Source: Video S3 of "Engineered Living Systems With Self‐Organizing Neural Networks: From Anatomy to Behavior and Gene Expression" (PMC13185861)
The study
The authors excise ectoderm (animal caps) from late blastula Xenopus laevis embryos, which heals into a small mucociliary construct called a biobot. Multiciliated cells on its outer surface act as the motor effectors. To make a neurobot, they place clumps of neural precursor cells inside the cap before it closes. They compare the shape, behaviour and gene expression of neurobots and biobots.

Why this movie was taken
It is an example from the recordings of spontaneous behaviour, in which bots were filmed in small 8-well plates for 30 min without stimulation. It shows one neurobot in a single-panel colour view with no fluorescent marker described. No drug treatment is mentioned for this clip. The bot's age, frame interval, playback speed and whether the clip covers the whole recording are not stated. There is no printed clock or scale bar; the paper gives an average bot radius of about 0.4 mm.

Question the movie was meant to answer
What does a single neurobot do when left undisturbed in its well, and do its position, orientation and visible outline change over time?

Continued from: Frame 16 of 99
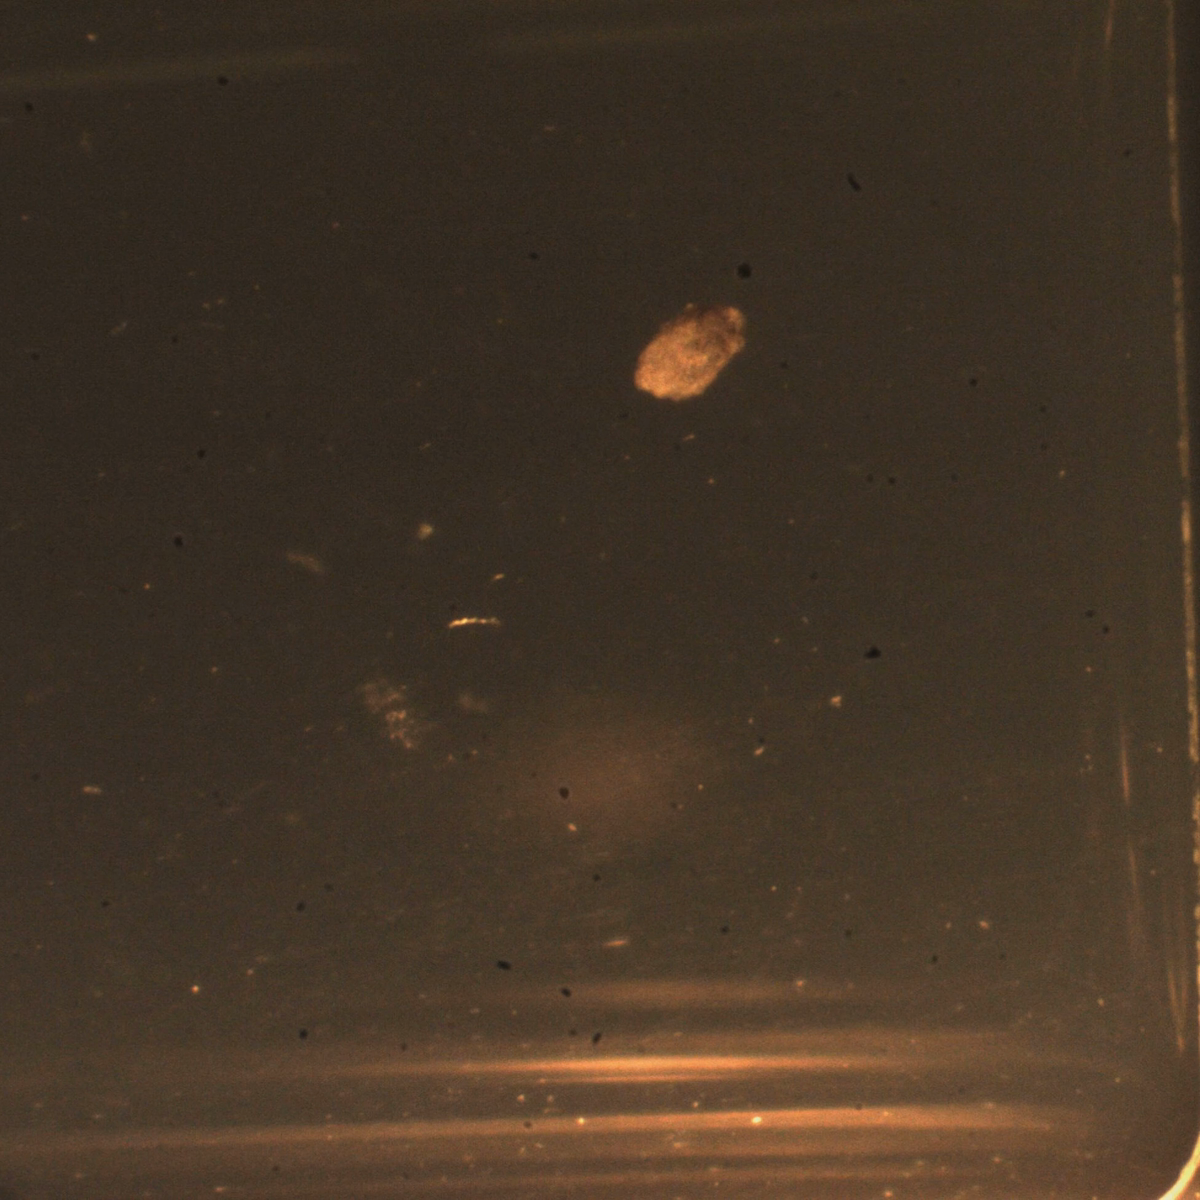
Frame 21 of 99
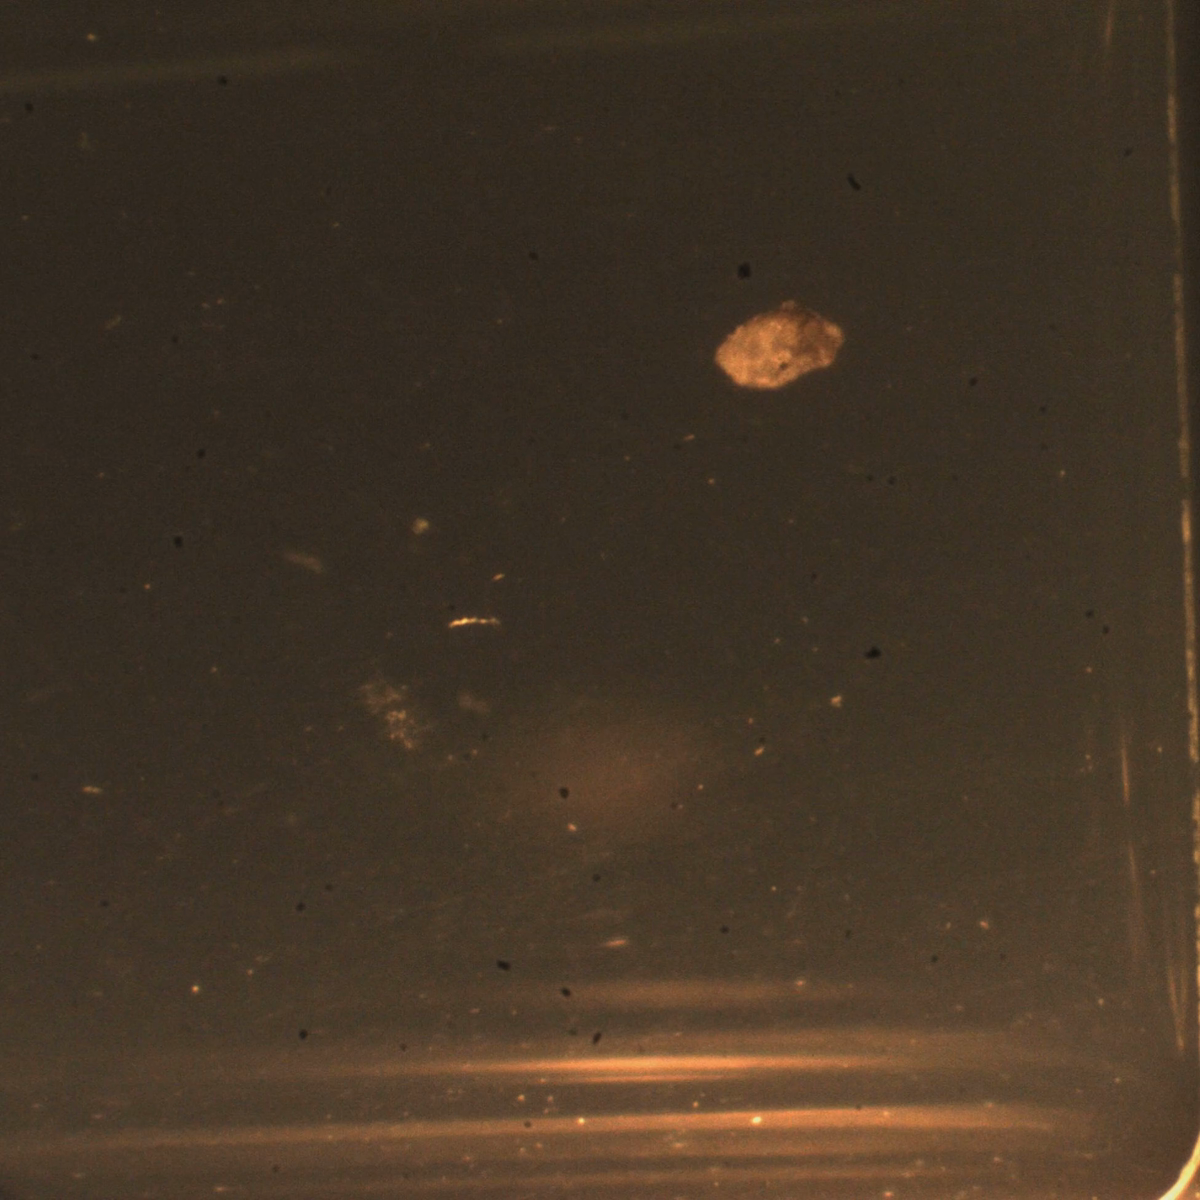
The neurobot's body is turning faster while it still swims knob-first, so the torque on it has grown relative to forward thrust. It again covers about 0.7 body length, but its long axis swings roughly 21 degrees, about one and a half times the previous turn and mostly after frame 18. Its path bends from obliquely across the well to almost straight toward the side wall, by about as much as in the previous stretch. Forward speed is little changed, so the cilia have probably not weakened overall; a different part of the unevenly ciliated surface may now drive the turn.

A slow roll could cause that: the dark patch, earlier along the outer flank, now lies more across the knobbed end, and the body looks slightly broader with a dent on its inner side. Changed lighting or some tissue bending could also contribute. The dark speck on the bot was already there before it arrived, so it is not a cell; such specks cannot report medium drift.

The next short step comes after four frames rather than three, still consistent with uneven sampling.

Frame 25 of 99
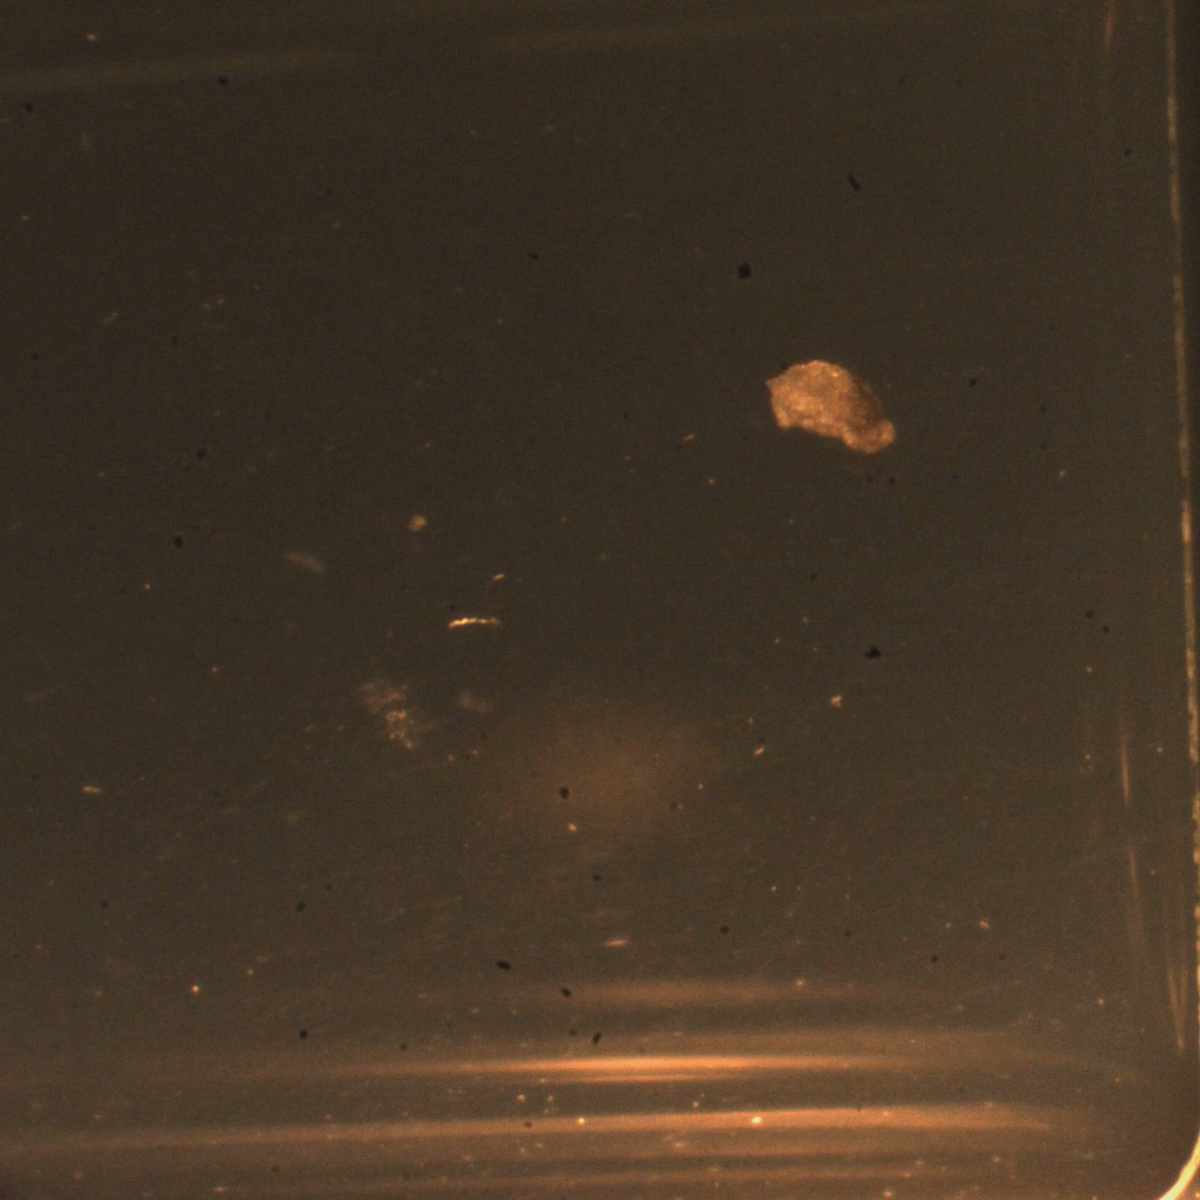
The neurobot is now in a tight turn without losing speed, so its surface cilia are producing still more torque for about the same thrust. It covers roughly 0.6 body length in four steps, a pace similar to before, while the long axis swings about 35-40 degrees in the same sense. Its path veers from toward the side wall to nearly parallel with it. The knob stays about two body lengths from the wall, so contact did not cause the turn. Travel now points well inward of the knob, and the body slips partly sideways.

The visible outline changes too: the inner dent deepens into a comma shape, the outer bump near the knob disappears by frame 24, and rear corners sharpen. A roll exposing another face of an irregular, stiff body probably explains this best, since animal-cap ectoderm normally lacks muscle; some bending cannot be excluded. A roll would also reorient ciliary forces, perhaps tightening the turn. The "compact ovoid" of frame 1 was therefore probably only one view of an asymmetric body.

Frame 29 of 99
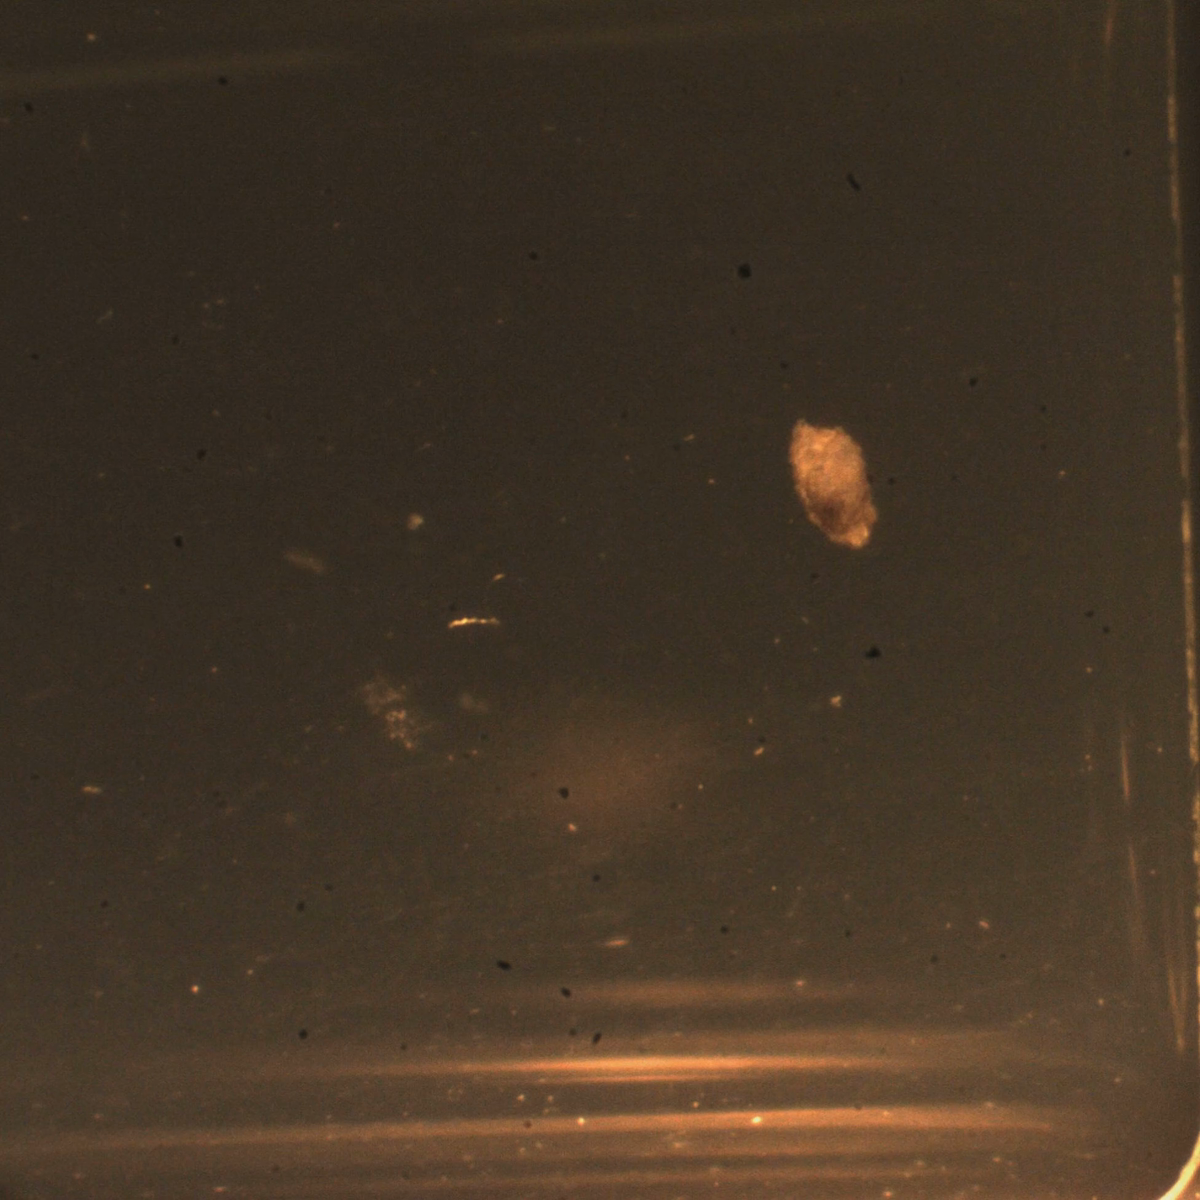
The neurobot keeps turning tightly while its cilia maintain forward thrust: it again travels about 0.6 body length, and its long axis swings roughly 40 degrees in the same sense. Its path runs parallel to the side wall, then slightly away from it, still inward of the knob, so sideways slip persists. Short steps at frames 26 and 29 again fit uneven sampling.

The dark patch crosses the neck from the outer toward the inner flank as the inner dent fills and a small outer bump returns beside the knob. These coordinated changes strengthen the case for a roll about the long axis, though shading or slight bending may contribute. Off-axis ciliary forces can roll and turn a rigid body together, giving a helix-like path without any change in beating.

Because the turn continues after the patch leaves the outer flank, my frame 16 suggestion that cilia near the patch drive it now looks weak.

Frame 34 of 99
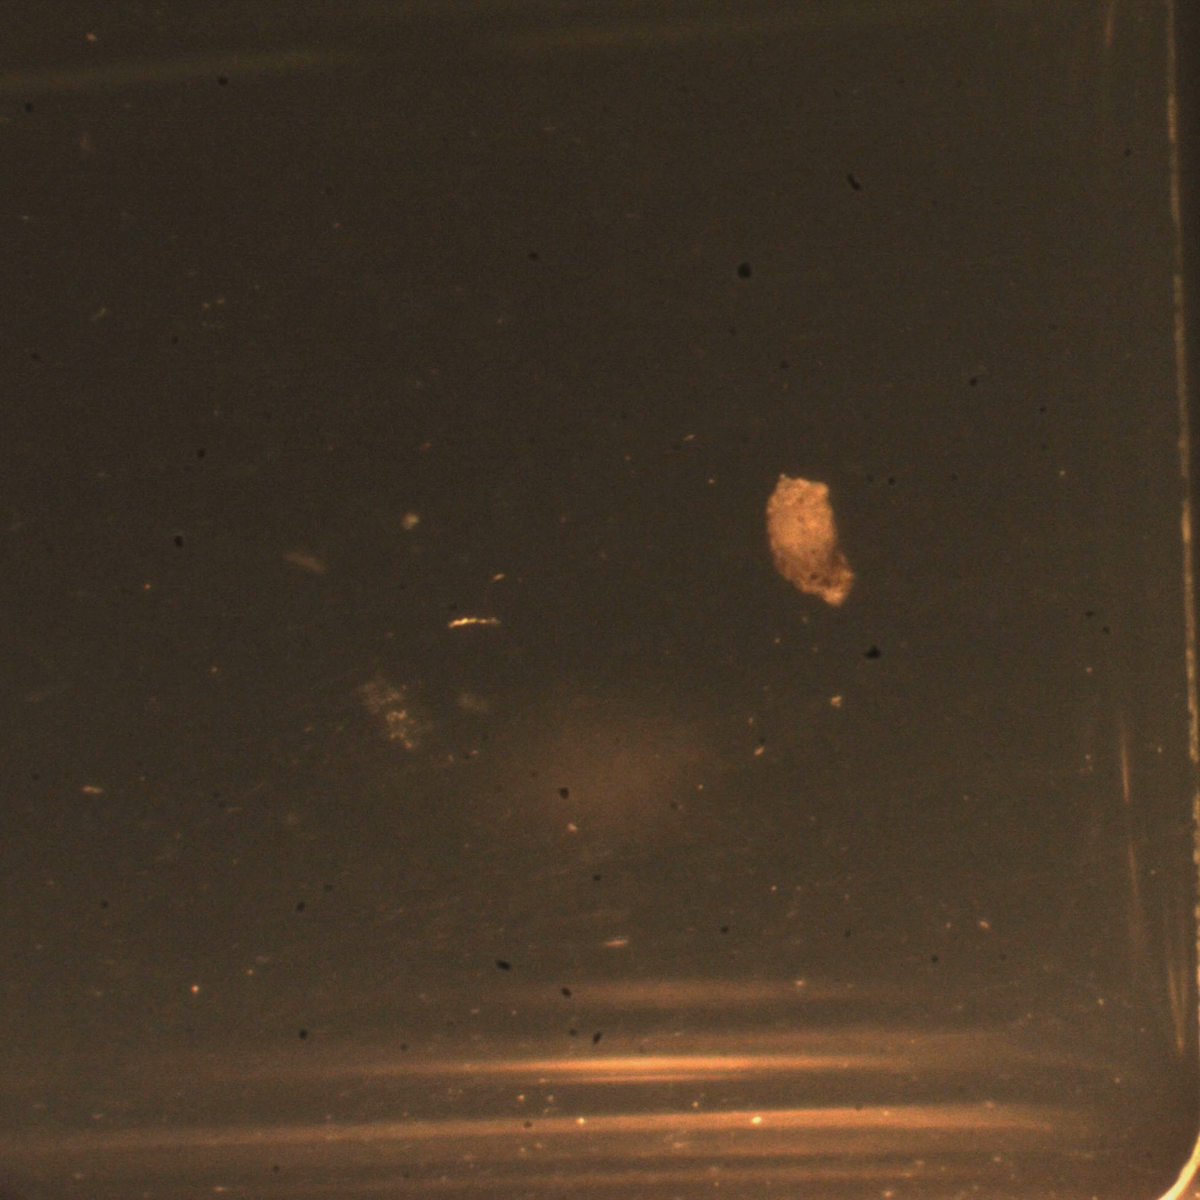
The neurobot slows and its tight turn ends and starts to reverse, although its cilia still drive it knob-first. It covers only about 0.45 body length in five steps, nearly all of them about a tenth of a body length, too little to blame on one short frame interval. The long axis swings about 17 degrees further up to frame 32, then turns back roughly 14 degrees by frame 34 as the knob points outward again, though the changing outline may account for part of that. Travel stays inward of the knob, but the last step runs nearly parallel to the side wall.

The dent, on the inner flank at frame 25, now lies on the outer flank, leaving a comma of opposite hand. A stiff, curved body would look like this after rolling about half a turn, which strengthens the rolling explanation over bending. Rolling also carries the ciliary torque around with the body, so steady beating could first tighten a turn and then undo it. The "persistent" torque of frame 16 therefore need not keep a constant direction in the well. Changed ciliary output or floor drag could still explain the slowing.

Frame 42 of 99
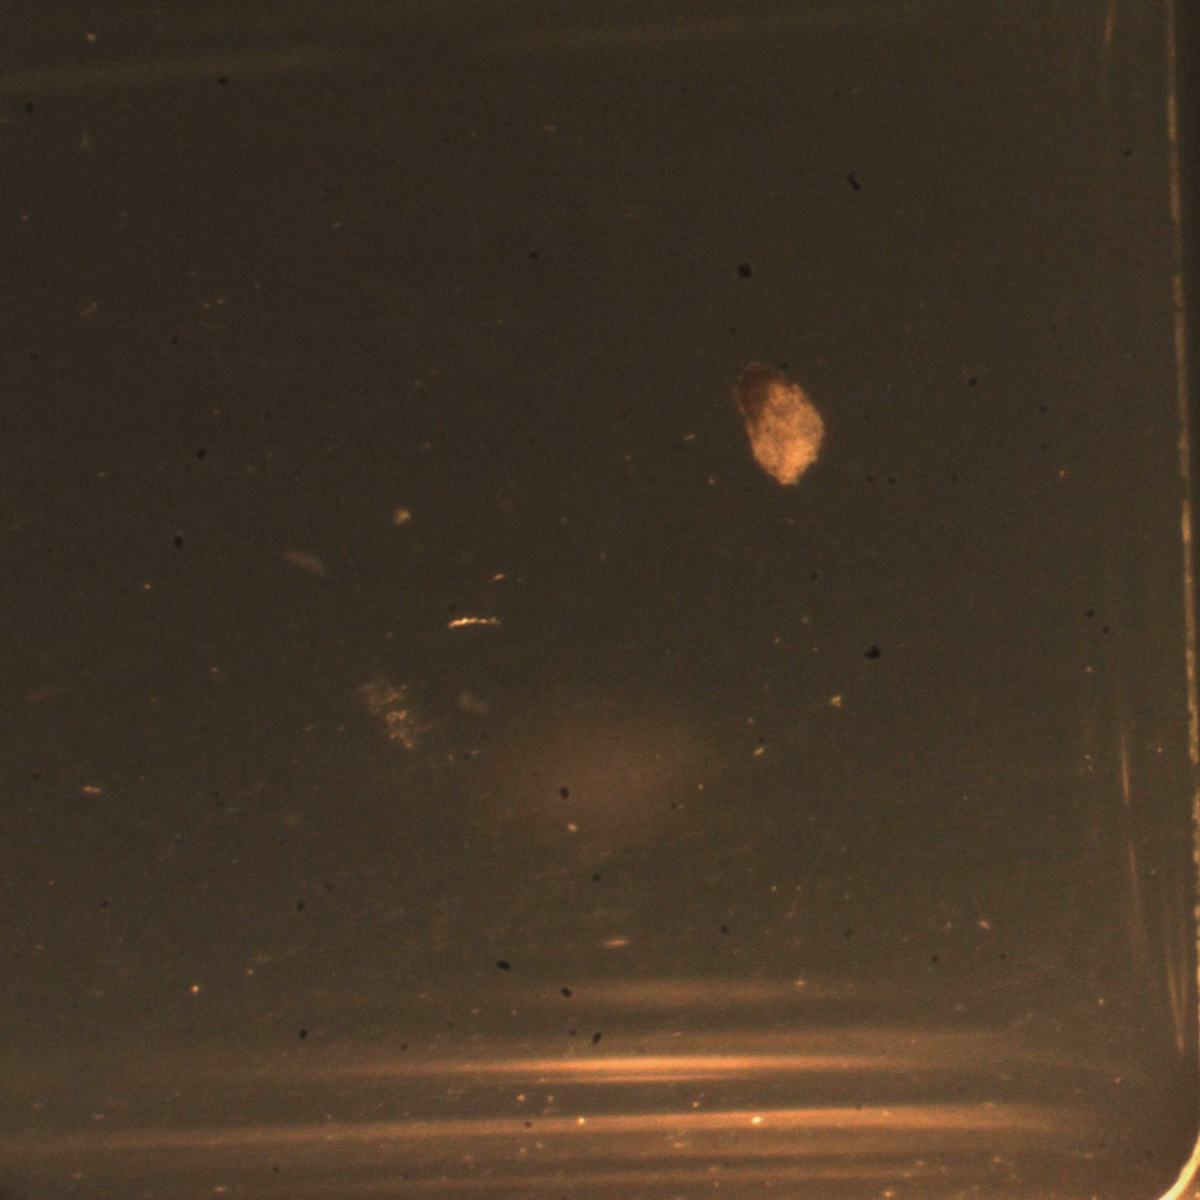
The neurobot makes a near U-turn in the opposite sense, so the net ciliary torque on its body has reversed in the well. The slowing at frame 34 now looks like the start of this reversal. Up to about frame 38 the body pivots almost in place, then swims off again by frame 42. The long axis swings roughly 170 degrees over the interval, and the last three steps cover about 0.8 body length. The knob stays about two body lengths from the wall, so contact did not turn it.

The dent faces the inside of this turn, as it did in the earlier, opposite turn at frame 25. That fits a torque fixed to an asymmetric body and carried over by the roll, without any ciliary reversal. Changed beating or slight bending remains possible.

From frame 38 a dark area spreads over the leading end and the dent becomes hard to see, probably through more roll or pitch exposing pigmented ectoderm, although the reversed heading also changes the shading.

